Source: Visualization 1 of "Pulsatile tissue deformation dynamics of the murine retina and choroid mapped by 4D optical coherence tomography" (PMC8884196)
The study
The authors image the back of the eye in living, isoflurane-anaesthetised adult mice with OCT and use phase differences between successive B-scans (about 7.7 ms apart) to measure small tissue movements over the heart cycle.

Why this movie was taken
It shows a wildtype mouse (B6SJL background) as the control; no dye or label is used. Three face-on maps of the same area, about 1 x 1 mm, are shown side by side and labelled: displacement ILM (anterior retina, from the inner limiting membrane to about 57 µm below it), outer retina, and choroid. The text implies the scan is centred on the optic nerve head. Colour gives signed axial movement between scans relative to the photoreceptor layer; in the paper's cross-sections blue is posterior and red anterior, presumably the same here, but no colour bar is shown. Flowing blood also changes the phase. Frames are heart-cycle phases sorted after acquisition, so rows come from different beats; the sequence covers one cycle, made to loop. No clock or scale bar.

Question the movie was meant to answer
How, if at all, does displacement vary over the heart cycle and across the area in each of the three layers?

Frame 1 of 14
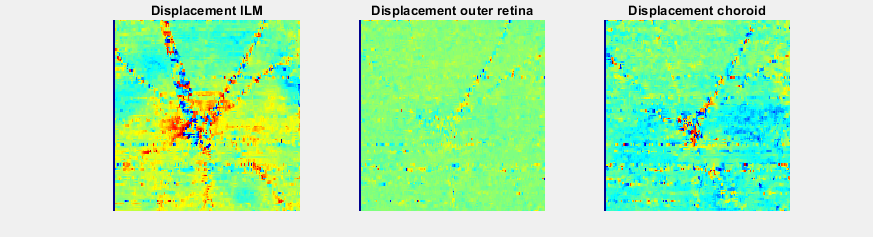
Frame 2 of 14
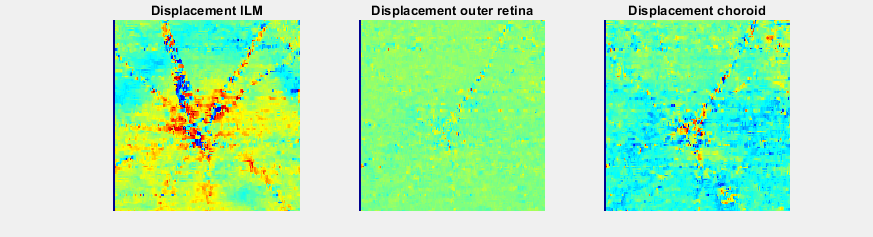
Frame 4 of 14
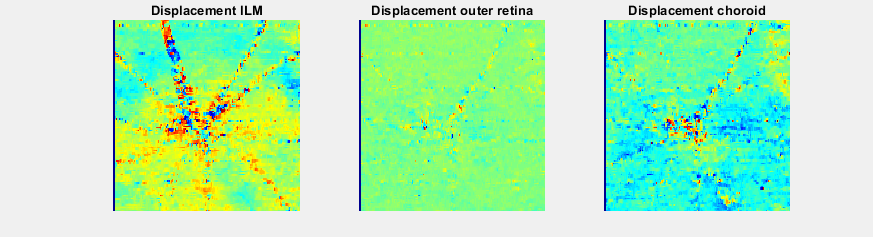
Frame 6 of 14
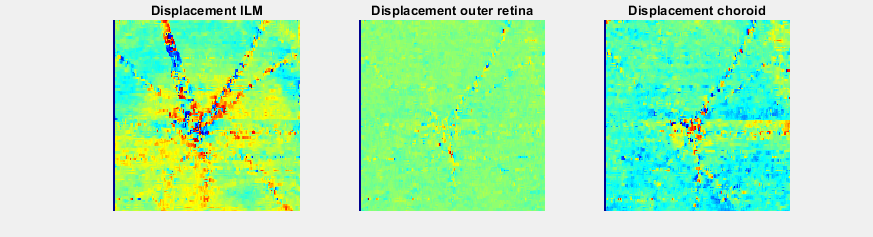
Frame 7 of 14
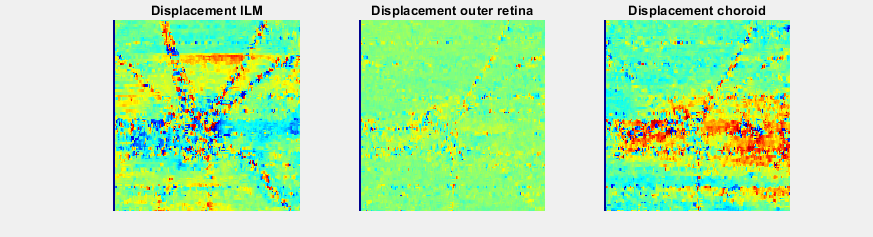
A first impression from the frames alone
Two inner-retinal territories move in opposite directions through the whole heart cycle, with a curved border that stays in place. The frames show the disc territory moving presumably anteriorly in the slow phase and posteriorly in the fast stroke, while the far and flank territory does the reverse. The border curves past the vessels instead of following scan rows, and both sides occur within single rows, so sorting cannot make it. A faulty photoreceptor reference alone is also a poor fit: it would add the same offset to inner retina and choroid, yet in the fast phase the far-side inner retina is more anterior while the choroid there is less anterior than elsewhere. Inference: the pulse thins one region as it thickens its neighbour, for example by bending or squeezing tissue around the nerve head, or by redistributing blood or fluid. Other possible causes are a slab that samples different tissue where retinal thickness changes, and phase wrapping during the stroke. Wrapping is unlikely for the slow phase, where the pattern is already present.

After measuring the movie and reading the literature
Neighbouring inner-retina patches pulse in opposite directions
In one normal mouse eye, a fixed zone of the inner retina shifts with each heartbeat in the opposite sense to the rest, measured against the light-sensing cells, and a second, diseased eye shows smaller reversed patches elsewhere; whether this is true tissue movement or an optical effect was not tested.

What decides the cause could not be run: depth profiles, thickness, a moved slab or a rotated scan are not in the data. What follows is a confirmed pattern with an untested cause.

In one normal eye, part of the inner retina carries the opposite sign to the rest. I inverted the colours and drew the territories from slow frames 2-6. The reversed set, a connected far-and-flank zone plus a small island, covers 29% of the map. Its median sign opposes the remainder in 12 of 14 frames, for example +0.41 against -0.23 in frame 9. In 11 of 14 frames at least 80% of the 81 rows holding both zones are strictly opposed; at turnover (7 and 12) and in frame 8 the split blurs. The border stays roughly in place, but its exact position is loosely tested: shifting the mask slightly, or mirroring it, keeps much of the contrast.

Sorting errors cannot split a row, and those present look different: a straight band in the knockout flips inner retina and choroid together. Wrapping cannot make the slow phase, though it distorts frames 8-9. The first reader's argument against a reference error holds in the fast phase but is weak within rows in the slow phase.

Beyond the first report, reversed tissue seems to lead the main zone in 12 of 12 flank row-blocks, by about one frame, and the choroid beneath it in 11 of 12. This uses the noisiest frames and recurs in only 1 of 2 knockout patches, so it is provisional. Reversed inner retina also tends to sit over weak choroidal signal in both eyes, which may mean shared mechanics or a shared measurement factor.

In the one other movie, a VLDLR eye, smaller reversed patches recur at other sites; the two-territory layout does not.

I favour true uneven deformation, at about 42%. Bending, squeezing and fluid shift are untested. A fixed 57-um slab sampling different tissue, or lateral pulsation across layers of differing slope, remain open. The flat outer-retina panel does not help, because its slab nearly coincides with the reference band.

The paper prints the pattern in Figs 4d and 6 without describing it. The nearest papers opened are the source itself, a later mouse study mapping absolute velocity, which loses the sign, and human work showing expansion near arteries before veins. Human nerve-head pulsation papers cited elsewhere could not be opened, so novelty is provisional.

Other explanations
1. Slab/depth sampling or segmentation (about 22%): the ILM slab is a fixed 57 um below an automatic line. For: curved patches, weak choroid in the same zones. Against: RNFL and IPL move with the same sign at the one place plotted in Fig. 3; normal slow-phase noise. Not excluded.
2. Lateral pulsatile motion across layers of differing slope (about 18%): Fig. 1 shows large bulk phase ramps. Rigid motion alone cancels along a straight A-line (inference). Against: planar R2 0.33, radial 0.33, quadratic 0.50, so no simple tilt; but these fits do not test local slope. Not excluded.
3. Photoreceptor reference error (about 7%): would move ILM and choroid the same way; fast-phase ILM-choroid r is -0.53 and -0.60 in the two eyes, but row-demeaned -0.36 and slow row-demeaned only -0.10 in the main eye, so the test is weak there. The flat outer-retina panel is no independent check: its slab (19-76 um) largely overlaps the reference band (10-66 um).
4. Phase wrapping (about 5% as sole cause): not for the slow phase; it can distort or even invert pixels in frames 8-9.
5. Sorting/desynchronisation (about 3%): present, but of another shape. In the knockout, rows above about 155 flip ILM and choroid together along a straight line; main-movie choroid timing drifts about 2 frames over rows and frame 12 has a straight step. It cannot split a row, though it confounds the top band and the between-row choroid difference.
6. Low signal or flow noise (about 3%): would not repeat in sign.

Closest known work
Nearest: PMC8884196 (opened, the source) prints the maps and describes retina-versus-choroid opposition. Left as new: opposition between zones inside the inner retina, which it does not describe.
PMC13104790 (opened, passages): mouse retinal pulsation maps under three anaesthetics, similar method, RPE reference; strongest around the nerve head; uses mean absolute velocity, which hides sign.
PMC8606136 (opened, passages and one section): human RNFL near vessels, photoreceptor reference; both artery and vein surroundings expand, artery first; no opposed territories in what I read.
PMC5562765 (opened, passages): rat retina versus chorioscleral motion with the retina as reference, so inner-retinal opposition is not measured; assumes neighbouring regions deform alike.
PMC11118210 (opened, passages): human nerve-head displacement magnitude. It cites Singh 2012, Hidalgo-Aguirre 2017 and Solano 2022 on nerve-head/peripapillary pulsation; one search did not return them. These and Spahr et al. were not opened, and may report relative disc-to-peripapillary motion.

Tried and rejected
Mask-roll null: the first version had a small-shift null equal to the real value (0.345), so it was uninformative; the row-demeaned version peaks at zero shift but falls off slowly, and the mirrored mask keeps 0.141 of 0.255. Planar, radial and quadratic fits explain 33-50%. Edge-column border crossings were unreliable. Velocity sums do not close everywhere (left flank -0.76, main +0.42 to +0.49, island +0.33; near 0 in the right flank), so I did not integrate to displacement. The near-border main-territory trough (12.4 at rows 45-52) is implausibly late and probably weak signal, so the size of the lead there is not used. Static thickness comparison could not be done. No test of mechanism was possible.

